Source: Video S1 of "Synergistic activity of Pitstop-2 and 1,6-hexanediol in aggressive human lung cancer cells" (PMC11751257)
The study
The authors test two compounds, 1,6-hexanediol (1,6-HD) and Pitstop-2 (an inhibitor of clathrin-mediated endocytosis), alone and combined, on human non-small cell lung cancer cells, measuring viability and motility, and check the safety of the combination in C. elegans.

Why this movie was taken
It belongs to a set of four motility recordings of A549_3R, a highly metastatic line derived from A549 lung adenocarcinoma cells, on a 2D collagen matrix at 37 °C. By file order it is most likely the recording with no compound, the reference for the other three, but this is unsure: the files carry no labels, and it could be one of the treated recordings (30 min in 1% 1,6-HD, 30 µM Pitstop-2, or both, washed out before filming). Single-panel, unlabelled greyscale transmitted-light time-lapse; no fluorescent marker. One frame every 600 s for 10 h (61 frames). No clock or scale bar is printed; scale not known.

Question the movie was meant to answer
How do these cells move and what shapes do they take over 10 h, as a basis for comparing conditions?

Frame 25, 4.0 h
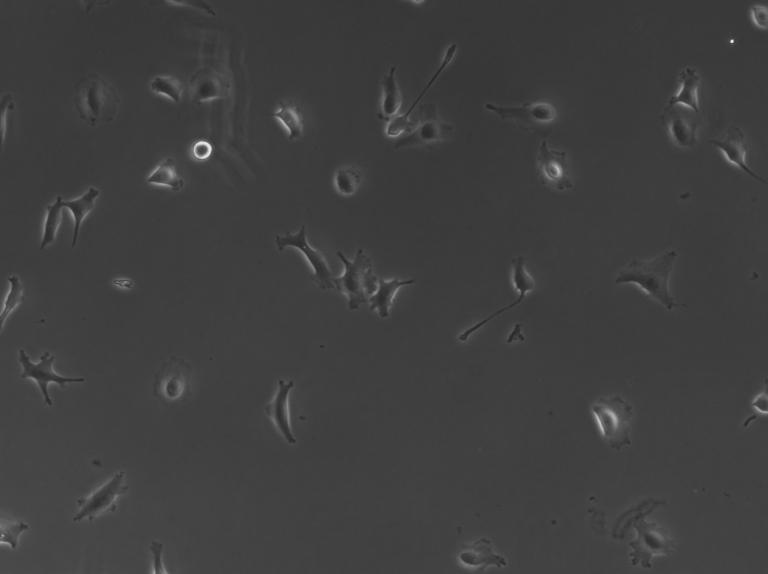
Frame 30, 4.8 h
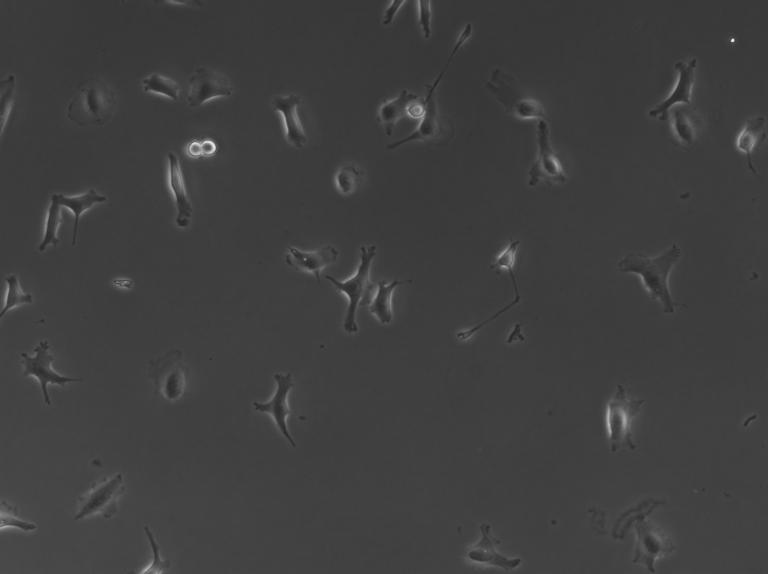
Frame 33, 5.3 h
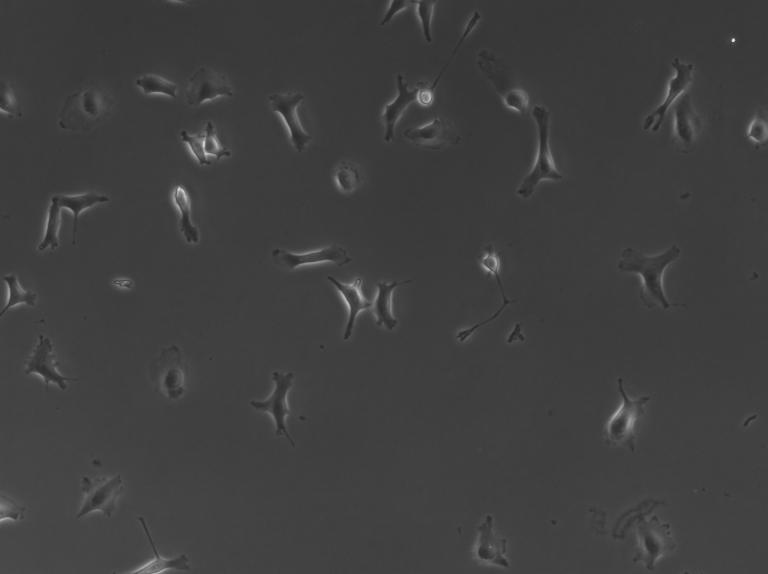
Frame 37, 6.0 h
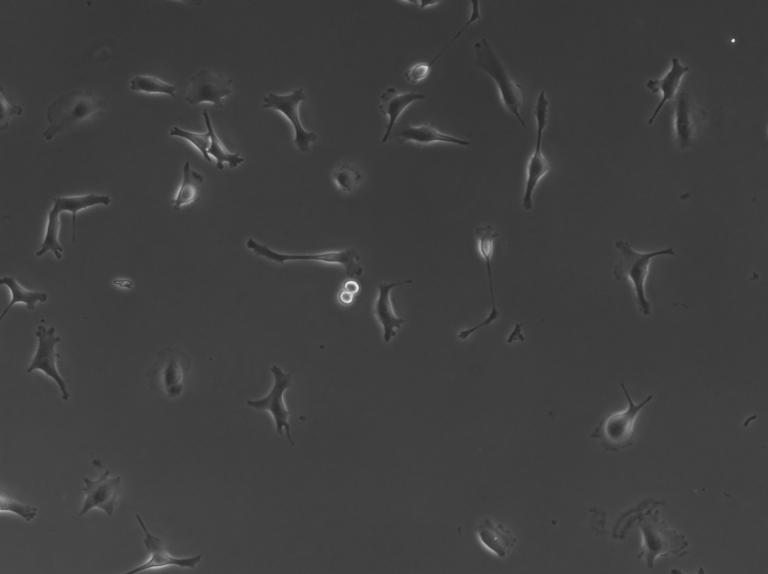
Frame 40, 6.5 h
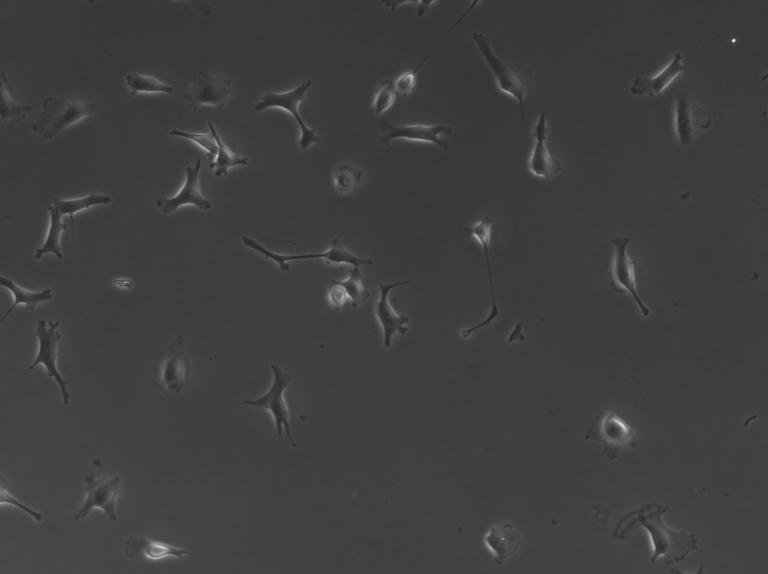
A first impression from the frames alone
A cell keeps one long tail for six hours while its rear anchor moves toward the body in steps. Seen: the tail bends partway along by 4.0-5.0 h. The bend is released near 5.5 h, the far tip draws in to a crescent-shaped end between 6.3 and 7.5 h, and that end becomes a teardrop and shifts again between 9.0 and 9.5 h. The thread becomes almost invisible but the body does not recoil, whereas most other tails in the field recoil within one or two 10 min intervals. Established: rear adhesions normally fail or disassemble under myosin II tension. Inference: load passes from adhesion to adhesion, or the swollen end is a nearly separate cytoplasmic fragment with its own adhesion and shape changes, joined by a membrane thread.

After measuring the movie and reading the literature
A stretched cell tail lets go in steps
One lung cancer cell that reversed direction stayed joined for about six hours to its former front end, which shortened in two separate steps while the connecting thread faded almost to nothing and then became visible again.

The decisive tests, for adhesion, force and continuity along the thread, cannot be run on this unlabelled movie, so the mechanism stays inferred. What is seen is one cell.

That cell keeps its tail for about six hours, and the tail end shortens in two steps. The tail began as a front. In the first two hours the cell spreads a lamella to the lower left; its tip keeps advancing while the neck thins and the body turns upward. This is a reversed cell still attached to its old leading end.

From 4 to 5 h the tail is sharply bent with both arms straight, which suggests a second holding point. At about 5.3-5.8 h the bend slips some 29 px sideways and away from the body, trailing a fine fibre. The title's 'toward the body' is therefore wrong for this event. The far tip, fixed until 6.2 h, then draws in to the thickened node by about 7.3 h. Signal falls at the tip and rises at the node, but its total is not conserved, so cytoplasm transfer is not proved. The lower tip stays put for about 1.5 h, lets go near 9 h, and the end becomes a hollow teardrop. Nearby debris excludes stage drift.

The thread is faintest at 9.0 h and clearer afterwards. Focus is not the cause, since debris contrast is constant. Some comparison lines were contaminated. The body moves back about 10 px by the end, without a large recoil.

How often does this happen? I followed four long tethers, two in this movie and one in each of two others. Kinks occur in three of four. Thickening or reappearance of the thread occurs in two of four; the other two faded. The two-step end move occurs in one of three ends that stay in view. In the remaining movie two processes retracted with no lasting tether. These counts make long tethers ordinary here, and the ordered release a single case. The first reader's contrast with other tails is untested, because my automatic count failed its control.

Slipping or release of several holding sites in order is the best explanation. Sliding rear adhesions, long-lived tail adhesions and reversal after failed retraction are already stated in PMC7463699; recoiling release is in PMC6414652. A nearly separate fragment is not excluded. The source's motility text, Fig. 2 and supplement do not mention tails.

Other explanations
1. Nearly separate cytoplasmic fragment on a membrane thread (about 15%). Test needed: photobleaching or cutting; cannot be run. For: the end keeps its own thickness while the thread is faintest, and a 2-part tail end remains behind in one other movie. Against: both steps shorten the end along the tail, no independent travel is seen, and the thread darkens again.
2. Local pull on the collagen under the tail (about 8%). Debris nearby does not move, but matrix directly under the tail is not visible.
3. Thread broke early, end is debris (about 4%). Against: line signal at frames 57-61. For: signal is weak at frames 54-55.
4. Migrasome or retraction-fibre swelling (about 2%). Against: the end begins as a lamella.
5. Stage drift or focus (under 1%). Against: debris position and contrast.

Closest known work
Nearest opened: PMC7463699 (matching passages). Same: it states that long-lived adhesions stabilise the tail, that retraction goes with adhesion sliding then disassembly, and shows FAK-depleted Rat2 fibroblasts with two opposed protruding ends or a tail that fails to retract followed by reversal. Left as new: only the description, in 1 unlabelled A549-derived cell, of two ordered releases with a pause and a thread that fades and reappears.
PMC6414652 (matching passages): trailing adhesion failure with sudden recoil and remnants in fibrous matrices; here there is no large recoil.
PMC12757058 (matching passages): competing arms and stick-slip loss of grip, on networks, in macrophages and endothelial cells.
PMC7617726 (matching passages): 0.5-3 µm swellings on retraction fibres; different origin.
PMC10881163 and PMC5674152: search openings only, not opened.

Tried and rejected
- Automatic tail-lifetime census failed its positive control: the target was not recovered as one long track. So 'most other tails recoil within one or two intervals' is untested; it fits 1 of 2 processes followed in another movie, which shortened within 3 frames.
- 'Mass transfer' from dark signal alone was dropped: the total is not conserved and the tip turns bright.
- The claim that the end piece in another movie was shed is not established: a faint line to the body is still discernible in some frames and fades in others.
- The column-scan measure of the other tether detects it only weakly before frame 84, at control level at frame 56.
- Searches for fragments and tethers returned mostly unrelated hits, so absence from print is not shown.

